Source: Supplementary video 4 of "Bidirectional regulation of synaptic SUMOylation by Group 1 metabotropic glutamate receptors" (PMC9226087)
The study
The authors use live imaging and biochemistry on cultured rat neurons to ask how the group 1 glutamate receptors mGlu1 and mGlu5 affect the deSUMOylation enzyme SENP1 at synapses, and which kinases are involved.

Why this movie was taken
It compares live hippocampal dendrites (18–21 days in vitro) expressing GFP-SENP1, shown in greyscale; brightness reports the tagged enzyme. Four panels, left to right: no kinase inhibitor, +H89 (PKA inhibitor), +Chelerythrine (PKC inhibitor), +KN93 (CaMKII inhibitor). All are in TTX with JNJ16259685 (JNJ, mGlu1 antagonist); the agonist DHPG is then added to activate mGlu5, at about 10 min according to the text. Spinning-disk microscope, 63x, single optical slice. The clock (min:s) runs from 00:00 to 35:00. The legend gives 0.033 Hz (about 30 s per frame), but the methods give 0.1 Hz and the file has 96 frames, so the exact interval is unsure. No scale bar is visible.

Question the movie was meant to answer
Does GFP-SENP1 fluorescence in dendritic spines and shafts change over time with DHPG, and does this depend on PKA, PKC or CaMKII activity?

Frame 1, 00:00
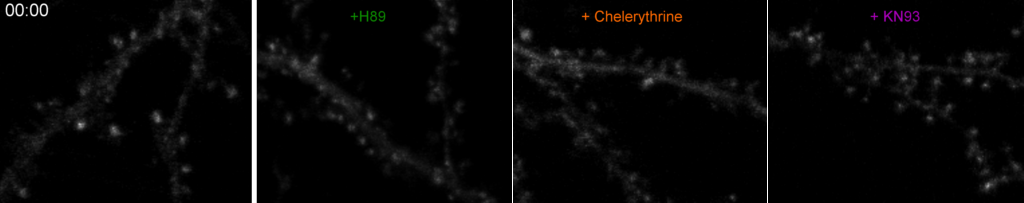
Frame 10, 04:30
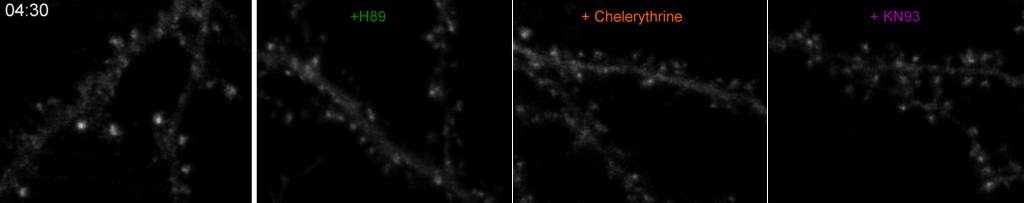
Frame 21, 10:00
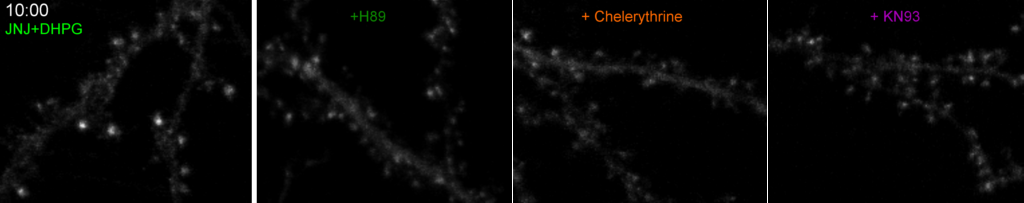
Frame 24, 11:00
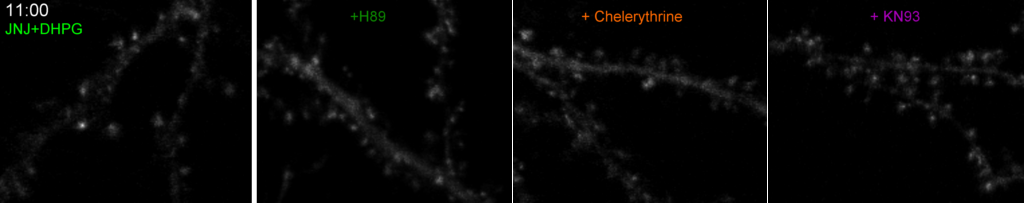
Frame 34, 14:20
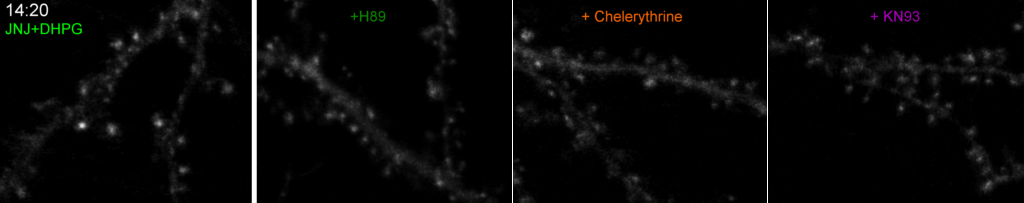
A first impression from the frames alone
GFP-SENP1 builds up in spines before any agonist, least where kinases are inhibited. Seen: in TTX and JNJ alone, the untreated neuron's head-to-shaft contrast rises by about a quarter in 10 min. Over the first 4.5 min, H89 heads gain about 15% (with a smaller shaft rise), chelerythrine heads a little under 10%, and KN93 heads stay level; all three inhibitor averages are nearly flat by 10:00. The inhibitor difference that DHPG is meant to expose is therefore partly present before DHPG. Known from other work: mGlu5 can signal without added agonist, through ambient glutamate or constitutive activity set by Homer proteins. Inference: a basal mGlu5-kinase tone, or a response to mGlu1 block, may already retain SENP1, with the inhibitors lowering that tone. One dendrite per condition, different focus and settling on the microscope could give the same order by chance.

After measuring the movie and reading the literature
Spine SENP1 can rise before the agonist
In the one nerve-cell dendrite given no kinase blocker, and in one other movie, the tagged enzyme brightened in dendritic spines before the activating drug was added, as one of the paper's own graphs also shows; part of this is sharper focus, and the differences between kinase-blocked cells rest on one dendrite each.

The tests that would settle this could not be run: mGlu5 block during the baseline, a volume marker, and replicate dendrites per inhibitor. One published average counts against the proposed mechanism: JNJ alone leaves GFP-SENP1 flat in 69 spines (Supplementary Fig. 5a).

What is seen: in the single no-inhibitor dendrite, 32 heads gained 27% in the ten minutes before DHPG while the shaft stayed level, so head/shaft rose by a quarter (interval 1.18-1.35). Without the dim first frames the rise is 20-26%. The other movies show it in one of three: video 3 rises (heads +26%, shaft -12%), video 1 is unclear and video 2 does not. So two of two no-inhibitor dendrites that the paper places in JNJ rise before DHPG; for video 3 this rests on Fig. 3a, because its legend says 'basal'.

The inhibitor order is only partly there. At 4.5 min H89 heads (+18%) exceed no-inhibitor heads (+14%), and at ten minutes they are still up, but with their shaft. Chelerythrine's ratio rises 13% and KN93's falls 8%. Each is one dendrite.

Focus is a serious rival. Shaft texture moves with head/shaft in four of four panels, and wide-area head signal rises less than the small disc: 21% against 27% here, 18% against 34% in video 3. About a fifth and nearly half of the rise is thus sharpening. The rest remains over a flat or falling shaft, which favours some real enrichment (about 0.6).

The paper already plots the rise. Fig. 3b climbs from about 0.92 to 1.05 before DHPG in 31 spines, with the shaft falling; the passages I read do not discuss it. Fig. 2 reports slow agonist-free accumulation with JNJ, attributed to constitutive mGlu1 activity. Supplementary Fig. 5b shows JNJ plus each inhibitor flat, but with JNJ alone also flat the averages show no baseline kinase effect.

Explanation: partial enrichment of SENP1 in heads, with a focus contribution, in two dendrites and one plotted average. That JNJ causes it is inferred (about 0.35). The inhibitor differences are most likely dendrite-to-dendrite variation and focus (about 0.7). Basal mGlu5-kinase tone stays possible at about 0.1.

In this one panel head/shaft climbs no faster after DHPG than before (2.7, then 2.2, then 1.4 %/min), although head brightness alone does not slow (2.3 then 2.7) and includes recovery from the frame-22 drop. KN93's slope rises after DHPG, from -0.7 to +1.0 at 12-22 min, then falls again. So a DHPG effect cannot be judged from slopes here; the averaged Fig. 5 and Supplementary Fig. 5 comparisons remain the evidence.

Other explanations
1. Focus settling explains most of the rise (about 0.25). For: sharpness follows head/shaft in 4 of 4 panels; heads narrow 2% here and 6% in video 3; large jump at frame 22. Against: wide-area head sums rise 21% and 18% with shaft flat or falling; Fig. 3b average of 31 spines (which may include the video 3 dendrite and share its focus problem).

2. Spine swelling instead of enrichment (about 0.15). For: no volume marker. Against: head width does not grow (x0.98).

Causes, if enrichment is real:
3. Basal mGlu5-kinase tone lowered by inhibitors (about 0.12). For: no-inhibitor dendrites rise, S5b is flat. Against: S5a JNJ alone flat; chelerythrine ratio rises here; one dendrite per inhibitor; mGlu5 never blocked in imaging I found.
4. Light or buffer-change response (about 0.1). For: 10-min preincubation and Earle's buffer. Against: control-solution averages flat.
5. Cell or session differences unrelated to drugs: cannot be excluded with 2 dendrites.

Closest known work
PMC9226087 (opened; the source) is the nearest. Same construct and conditions. Fig. 3b plots the pre-DHPG rise and Fig. 2 reports agonist-free accumulation with JNJ. What is left as new is small: pointing out that the baseline slopes, in one panel of video 4 and in Fig. 3b, and that the inhibitor panels of this movie differ before DHPG without support from replicates.
PMC5653653 (opened, passages only): Homer1a disrupts mGluR5-Homer binding. Background to the basal-mGlu5 idea; no SENP1, and the passages found did not show agonist-free signalling.
PMC6946540 (abstract only): blue light alters gene expression in cultured neurons; bears on the light rival, no spine imaging.
The authors' earlier mGlu5/SENP1 paper (ref. 16) did not come up in three searches and was not read.

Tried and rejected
- Drift and repeated frames as cause: none found.
- First-frame dimness as whole cause: rejected; ratio rise is 1.20-1.26 without it.
- Focus as whole cause: not rejected, only limited by wide-area sums.
- Field tilt: shaft change equal top and bottom (1.007, 1.004) but heads differ (1.18, 1.35), so not fully excluded.
- Video 3 and video 4 being one recording: rejected; no frame-22 drop in video 3, frame-to-frame correlation -0.04.
- H89 as enrichment: rejected (head/shaft x0.98).
- Positive control: the same measure shows a post-drug head/shaft rise in 3 of 3 other movies (x1.61, 1.54, 1.29).
- Limits: saturated pixels in video 3; approximate time axis after 10 min in videos 1-3; shaft fall in video 3 depends on mask (x0.88 a check, x0.93).

